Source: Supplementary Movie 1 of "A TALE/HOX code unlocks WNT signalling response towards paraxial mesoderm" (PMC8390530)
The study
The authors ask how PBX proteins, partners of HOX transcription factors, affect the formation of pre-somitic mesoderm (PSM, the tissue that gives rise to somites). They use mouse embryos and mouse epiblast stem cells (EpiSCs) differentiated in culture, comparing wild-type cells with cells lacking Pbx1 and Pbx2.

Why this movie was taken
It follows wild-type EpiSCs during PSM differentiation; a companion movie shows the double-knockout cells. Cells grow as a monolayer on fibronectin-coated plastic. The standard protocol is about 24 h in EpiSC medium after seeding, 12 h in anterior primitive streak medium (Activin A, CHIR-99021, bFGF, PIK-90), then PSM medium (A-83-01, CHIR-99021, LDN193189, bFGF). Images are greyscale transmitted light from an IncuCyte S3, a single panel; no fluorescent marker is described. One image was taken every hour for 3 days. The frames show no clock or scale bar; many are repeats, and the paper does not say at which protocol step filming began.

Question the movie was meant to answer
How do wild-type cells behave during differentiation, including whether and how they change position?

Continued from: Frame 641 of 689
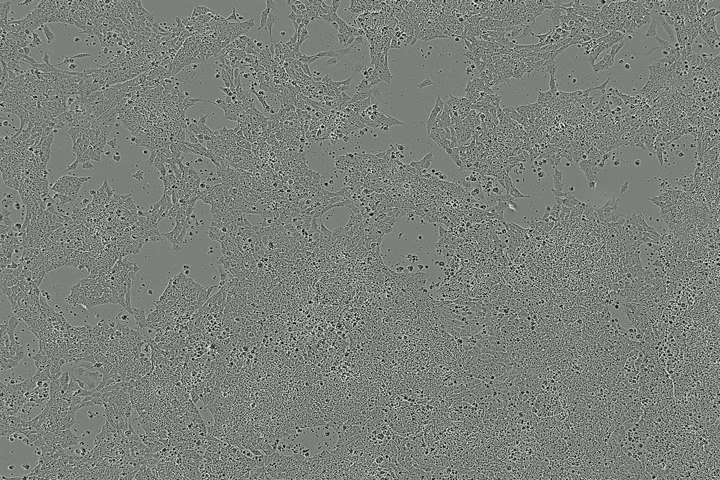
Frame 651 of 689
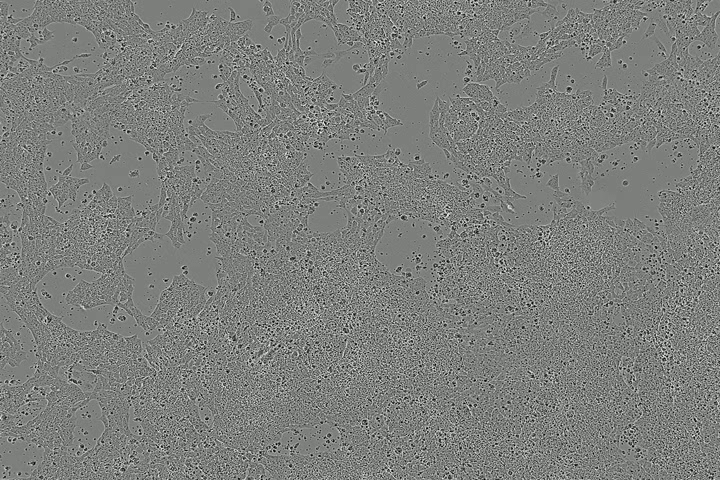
At the upper right and on the left, cells are retracting around bare matrix while the crowded lower sheet stays cohesive and even seals a slit at the dense focus's flank, all within about one hour. At the upper right, strands that crossed or jutted into the gaps shorten or disappear, leaving small isolated cells. On the left, space widens beneath a peninsula of cells, and the small island draws in to a star shape. Actomyosin contraction outpacing integrin grip would explain these changes.

In the central gap, several granular bodies vanish or move to the rim, so they were probably loose, dying cells. The rim fills a notch below and becomes rounder, while the neighbouring hole broadens. Granular clusters on the sheet also thin out and redistribute, the only clear dip in a rising trend. Disturbed medium could have moved loose bodies, but the PBX-deficient culture of the companion movie shows no such dip, so a shared medium change is not supported.

The lone upper cell, which I had treated as unchanging, pulls in its processes and becomes compact, perhaps losing grip or preparing to divide. Movement still has no common direction.

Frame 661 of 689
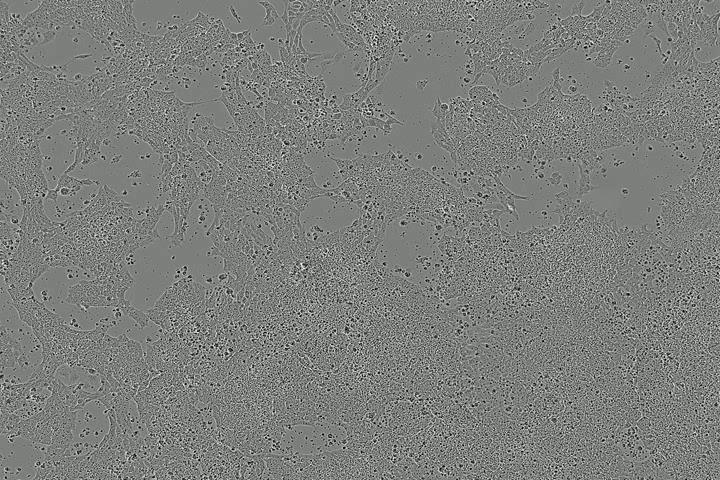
The cells are tightening the upper-right islands and reconnecting on the left, all within about one hour. Above the dense focus, the ring of well-outlined cells blends into fine-grained packing and the island takes on a rounder, lobed edge. Pointed processes into the neighbouring gap shorten, and an isolated angular cell there rounds up. Junctional tension with weakening integrin grip would explain this, although the rounded cell could be dying or entering division.

On the left, a peninsula of cells stretches into a thin strand toward the small island, which now appears tethered to the sheet. The slit-like hole above and the small one left of the central gap nearly close, so crawling locally offsets the retraction. The hole beside the central gap still widens, and the window near the bottom becomes smoother and clearer. Round, granular bodies rebound by roughly a sixth, many of them in the gaps and at their rims, so the thinning I described was brief and cell shedding or death probably continues.

The lone upper cell spreads slightly again without moving, so its compaction was reversible and brought no visible division. Movement remains local.

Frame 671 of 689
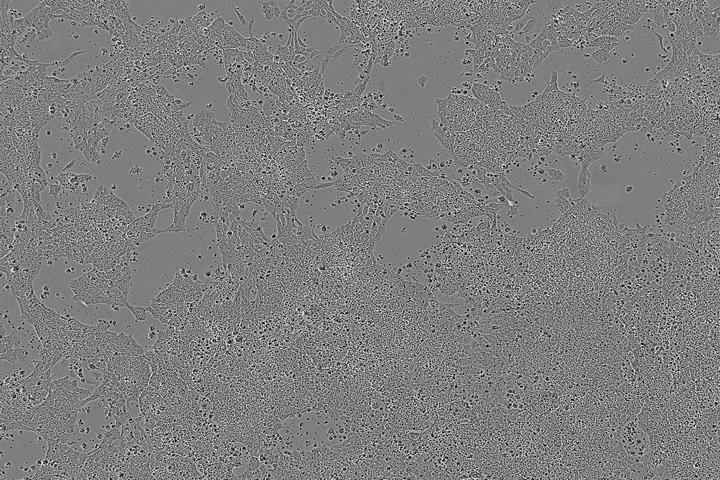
The cells lose more cover here than in the preceding hours, as links across open matrix break faster than they form. On the left, the thin strand that tethered the small island parts and its peninsula draws back to a blunt end. A strand crossing the gap farther up also vanishes, leaving one broader space. Above the dense focus, bare matrix widens by about a fifth behind smooth borders. The small hole left of the central gap reopens with smooth edges, so the reconnection and closure I described there were temporary. Actomyosin contraction outpacing integrin grip would explain all of these.

Elsewhere cells build links: on the left, a curved bridge encloses a pocket of the bay, and above the dense focus a stalk extends toward the lower sheet. The hole beside the central gap stays broad. The lower sheet is mostly even, and the curved seam of the former island disappears, probably as junctions remodel and cells crowd over it, although a focus change could help hide it; yet a pale, smooth opening also appears just below the central gap.

The lone upper cell remains in place, and movement still has no common direction.

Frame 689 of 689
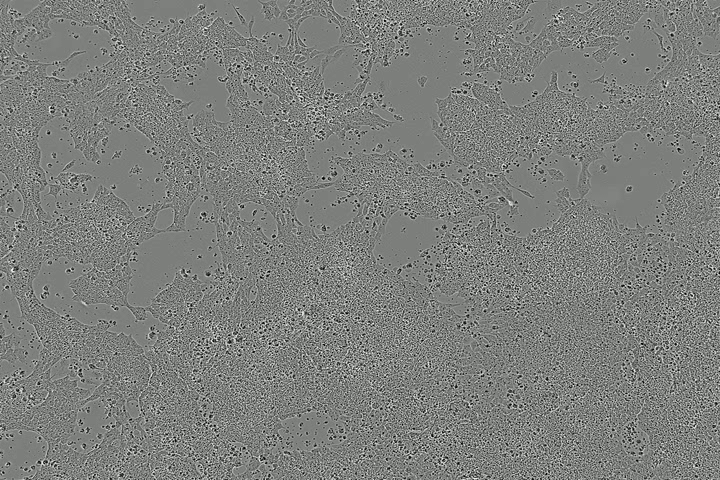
The cells show no change here: every border, process and even loose round body keeps its exact place, although neighbouring images earlier always differed. Living cells this active would not freeze together, so this is almost certainly the last image being held, and it says nothing about the cells settling.

The wild-type culture therefore ends as a crowded, cohesive sheet below and a perforated network above and to the left, with thin bridges, concave borders and a few isolated cells. Across the movie, cells changed position mainly by spreading, joining and retracting as connected groups. Actomyosin tension, junctions and integrin grip probably set that balance, while division probably added density.

My repeated statement that movement had no common direction rests on moving borders: hourly images could not trace cells within the dense sheet, so directed or mesenchymal movement there remains possible. PSM fate cannot be read from shape.

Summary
Times assume evenly spaced hourly images (about ten frames each); my notes begin at frame 231, about 23 h into filming. Epiblast stem cells balance integrin grip on fibronectin against cadherin cohesion and actomyosin tension, while Wnt, FGF and Activin signals can shift that balance. None of these molecules is visible here.

Cells were already spread in the first image and their cover roughly doubled by 23 h, with a sudden culture-wide rounding near 19 h. At 23 h, round, spindle-shaped and clustered cells coexisted. Over the next 6 h, islands compacted and reshaped without dispersing. Near 31 h, their borders loosened abruptly across the culture and many cells spread individually. From about 32 to 45 h, patches enlarged and fused into a nearly continuous lower-right sheet, probably through crawling and division. From about 47 h, crowding became uneven and fine-grained packing spread through the sheet; from about 53 h, smooth-edged holes opened above and to the left.

Cover peaked near 60 h and then receded slightly, as bridges broke and reformed within an hour and dark, round bodies roughly tripled. The culture finished as a dense lower sheet and a perforated upper network. The last frames are a held image.

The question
The movie answers this partly. Wild-type cells clearly change position: they loosen and spread (frames 301–321), advance from opposite sides to close gaps (321–511), then retract, bridge and condense as connected groups (531–671). The visible borders show no common direction, and I saw no lasting mesenchymal dispersal; the loosening could be a partial transition.

Hourly, unlabelled images cannot follow cells inside the dense sheet, so directed movement there remains possible. Nor can they separate migration from proliferation, or establish PSM fate. Two abrupt steps 12 h apart, near 19 and 31 h, fit the planned swaps into primitive streak and then PSM medium, but this is inferred. In the companion movie, the double-knockout culture has abrupt steps at the same times, yet after the second its cover stays nearly flat for hours, and over a quarter of the field is still bare at the end. That culture began sparser, so the difference cannot be assigned to PBX-dependent motility alone.

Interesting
First, islands loosened across the culture between two successive images (frames 301–311), 12 h after the earlier rounding. A swap to PSM medium may have altered junctions and adhesion together. I am confident of the event, less of its cause. Timestamped medium swaps, omitting CHIR-99021 or bFGF singly, with live E-cadherin imaging and T (Brachyury) and Tbx6 staining, would test it.

Second, the late sheet opened rounded holes while crowding elsewhere (frames 531–671). This resembles a layer dewetting when contraction exceeds adhesion. I am confident of the opening, moderately of the mechanism; cell loss could contribute. Blebbistatin, graded fibronectin, traction microscopy and nuclear tracking could separate these.

Third, dark, round bodies nearly tripled from frame 575 to 671, over the dense sheet and in the gaps, with a smaller rise in the sparser knockout culture. In other epithelia crowding makes live cells extrude and then die [PMC12571905]; the medium may instead reduce survival. The increase is clear; death is probable, and some may be dividing cells. Live caspase-3 and viability reporters, phospho-histone H3 staining and matched seeding densities would distinguish these.

